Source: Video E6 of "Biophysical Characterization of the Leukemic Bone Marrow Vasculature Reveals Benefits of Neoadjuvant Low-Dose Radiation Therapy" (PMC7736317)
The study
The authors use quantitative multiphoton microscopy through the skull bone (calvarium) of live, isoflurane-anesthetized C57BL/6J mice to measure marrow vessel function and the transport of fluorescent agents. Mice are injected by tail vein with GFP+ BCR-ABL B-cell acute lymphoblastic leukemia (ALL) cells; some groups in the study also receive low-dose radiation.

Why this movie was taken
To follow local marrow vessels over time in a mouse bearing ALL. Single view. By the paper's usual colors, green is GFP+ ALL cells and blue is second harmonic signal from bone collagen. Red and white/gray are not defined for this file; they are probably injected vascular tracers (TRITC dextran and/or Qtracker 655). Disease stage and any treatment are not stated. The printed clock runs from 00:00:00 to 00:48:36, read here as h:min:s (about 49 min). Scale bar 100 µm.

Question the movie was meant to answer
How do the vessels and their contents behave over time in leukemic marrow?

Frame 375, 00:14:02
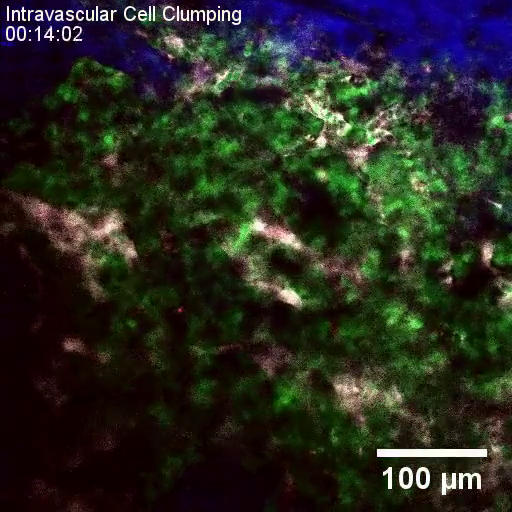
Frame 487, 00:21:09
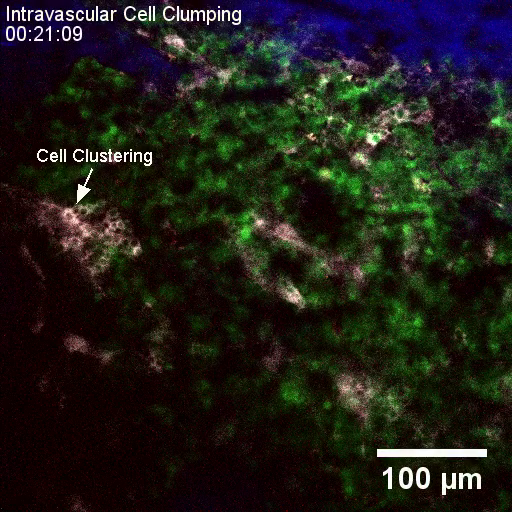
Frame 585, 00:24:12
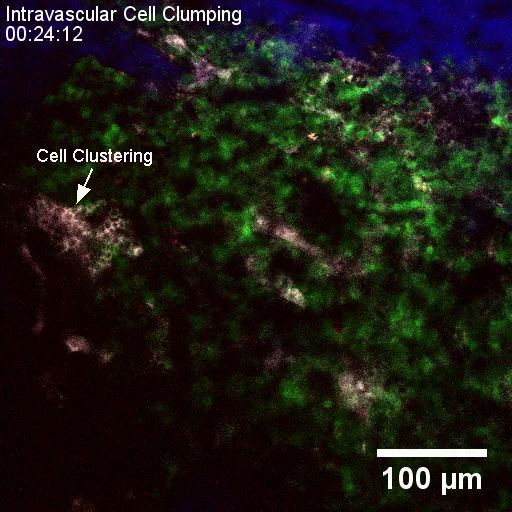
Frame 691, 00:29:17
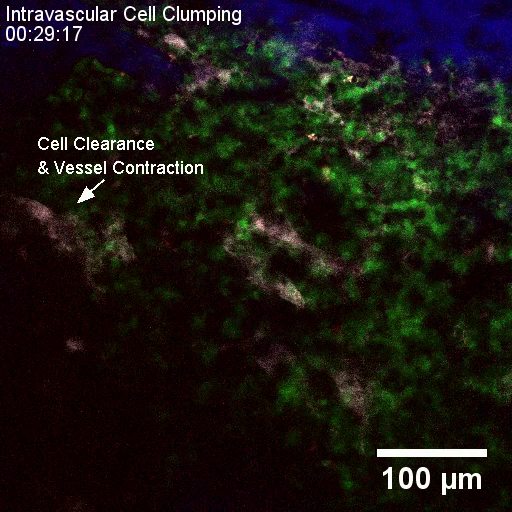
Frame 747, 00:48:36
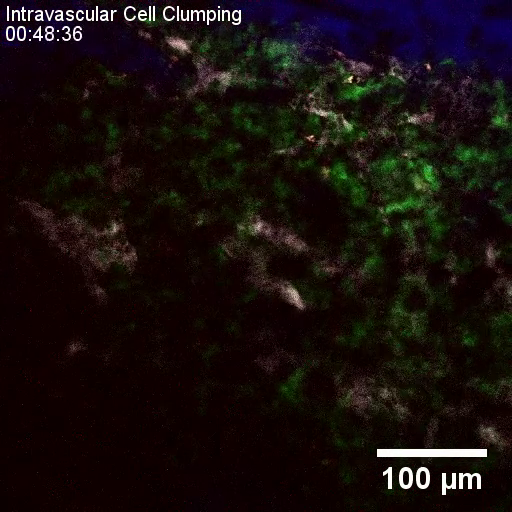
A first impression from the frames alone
The 'cluster' may be cells made visible by stalled flow rather than cells newly aggregated. Seen: the lumen changes from fairly smooth tracer to a sharp honeycomb of cell-sized bodies from about 16-17 min. Most rings keep their places from 19:07 to 24:12, and the honeycomb is replaced by smooth tracer by 26:14. A small separate channel below shows similar rings over much of the same period. Known: cells moving much farther than a cell diameter during an exposure blur into the plasma, whereas stopped cells appear as dark outlines. Inference: smooth tracer may mean moving cells and the honeycomb local stasis, with 'clearance' being flow resuming. Cell number in the lumen need not have changed. A depth shift is the main rival, because image sharpness and the neighbouring tissue change in the same minutes.

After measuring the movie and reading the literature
Stalled cells in a marrow vessel, cause unsettled
In one vessel of one leukaemic mouse, dark cell outlines appear and mostly stay put from one minute to the next for about six minutes, which fits stalled blood, but the movie cannot tell whether cells gathered there or simply stopped, and the later "clearance" is not just flow restarting.

Three limits come first. Flow was not measured, there is no z-stack, and the smooth lumen is not structureless: dark spots also persist there (70/99 matches at 4 s spacing). Everything below concerns one vessel, in one mouse, over one episode.

The left sinusoid is fairly smooth until about 15 min, carries a honeycomb of cell-sized dark bodies from 16:04, and has lost it by 26:14. The established honeycomb is only seven real images, most of them held for about 32 file frames. Between consecutive images 104 of 142 bodies are found again, against 47 of 103 in the smooth phase just before at the same spacing and 51 of 114 afterwards. Start and end are abrupt and local. That supports slow or stopped blood. But only 4 of 25 bodies are matched in all seven images, and 7 of 25 in at least six, so the cells shuffle. "Most rings keep their places" is true minute to minute, not for the whole period.

Stasis is also what the authors say. They report non-moving cells and intermittently closing vessels and cite this video. The bodies are GFP-dim (0 of 25 above the tissue upper quartile, with over-subtracted unmixing), so they are probably mostly not bright leukaemic cells.

Did cells gather or just stop? I first took the tracer budget to favour stopping: relative to three reference vessels, honeycomb tracer is 1.26-1.36 times its earlier level in the main lumen and 1.01-1.08 in the lobe. But a stalled vessel keeps tracer while others wash out. Absolute lobe signal fell throughout, and the first three images show a 24-33% lobe deficit. The question is open.

A second movie adds both support and a warning. In the 8% ALL mouse one vessel segment holds two or three dark bodies for minutes, then turns smooth yet stays brighter than its neighbours (by eye). Such stalls may not be unique, but a smooth lumen need not be flowing.

"Clearance" is not simply flow resuming. Bright area falls from 3937 to 1420 px, a thin channel disappears for good, and GFP tissue becomes relatively brighter where the lobe was. Collapse or local displacement fits better; smooth tracer returns at 31-36 min. A local depth change remains the main rival, while a global one is excluded.

Stationary shadows are the standard sign of capillary stalls, and adherent AML clusters that compromise marrow flow are published. What remains new is a caution about the word "clumping". Fig. E6 could not be opened as an image.

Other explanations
1. Local change of depth or tissue position, 0.3. For: relative GFP by the lobe goes 0.60-0.63 to 0.40-0.45, then 0.56-0.63; the thin channel fades in (17 to 35) and vanishes in one step; GFP by the lobe correlates 0.48 across the end against 0.88-0.89 at right. Against: no global jump, right-hand GFP correlation 0.94 at the break; left tissue does not clearly return to its earlier pattern (0.40 pre-post against 0.47 pre-honeycomb), though slow drift blurs that test. Swelling and collapse of the vessel would also move tissue.
2. Stasis with real accumulation or packing (the authors' clumping), 0.15. For: early lobe deficit and falling absolute signal. Against: tracer ratio recovers with rings present, but trapping could produce that. It is not ruled out.
3. Encoding, averaging or exposure artefact, 0.05. Against: rings seen in short holds (381, 385, 589), absent in long holds (591, 625, 657); no noise correlation between images in the dark region from 17:05 on. For: one earlier pair, from 16:04, shows 0.27, and earlier images are visibly smoother, so contrast before about 17 min may be understated.

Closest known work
Nearest: PMC7736317 (source, opened): same event, described as non-moving cells, clumping, opening and closing. Left as new: image-to-image counts, and the point that the movie does not separate stopping from gathering.
PMC5766835 (opened, passages): AML cell clusters adherent to the vessel's inner surface compromise blood flow; differs in leukaemia and in labelled leukaemic cells, whereas bodies here are GFP-dim.
PMC10495839 (opened, passages): brain capillary stalls defined by RBC shadows stationary for two or more frames, with any movement counted as flow; same optical logic. By that strict rule this lumen, with rearranging bodies, would not be a complete stall.
PMC7156750 (opened, passages): norepinephrine contracts marrow arteries and reduces flow; a possible cause only.
PMC5598545 (search abstract only): abnormal leaky AML marrow vessels.

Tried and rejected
Global focus or drift: rejected. Saturation: at most 3% of red pixels in the left lumen. Texture correlation as proof of stasis: rejected, because the smooth phase scores almost as high. My first claim that the tracer budget favours unmasking: withdrawn as decisive, because trapped tracer biases it. The "bottom" reference after the episode: rejected, because that vessel itself faded (ratios 3.03 and 3.90). Earlier lobe deficit of "about 40%": corrected to 24-33% over three images; about 40% holds only for the first.

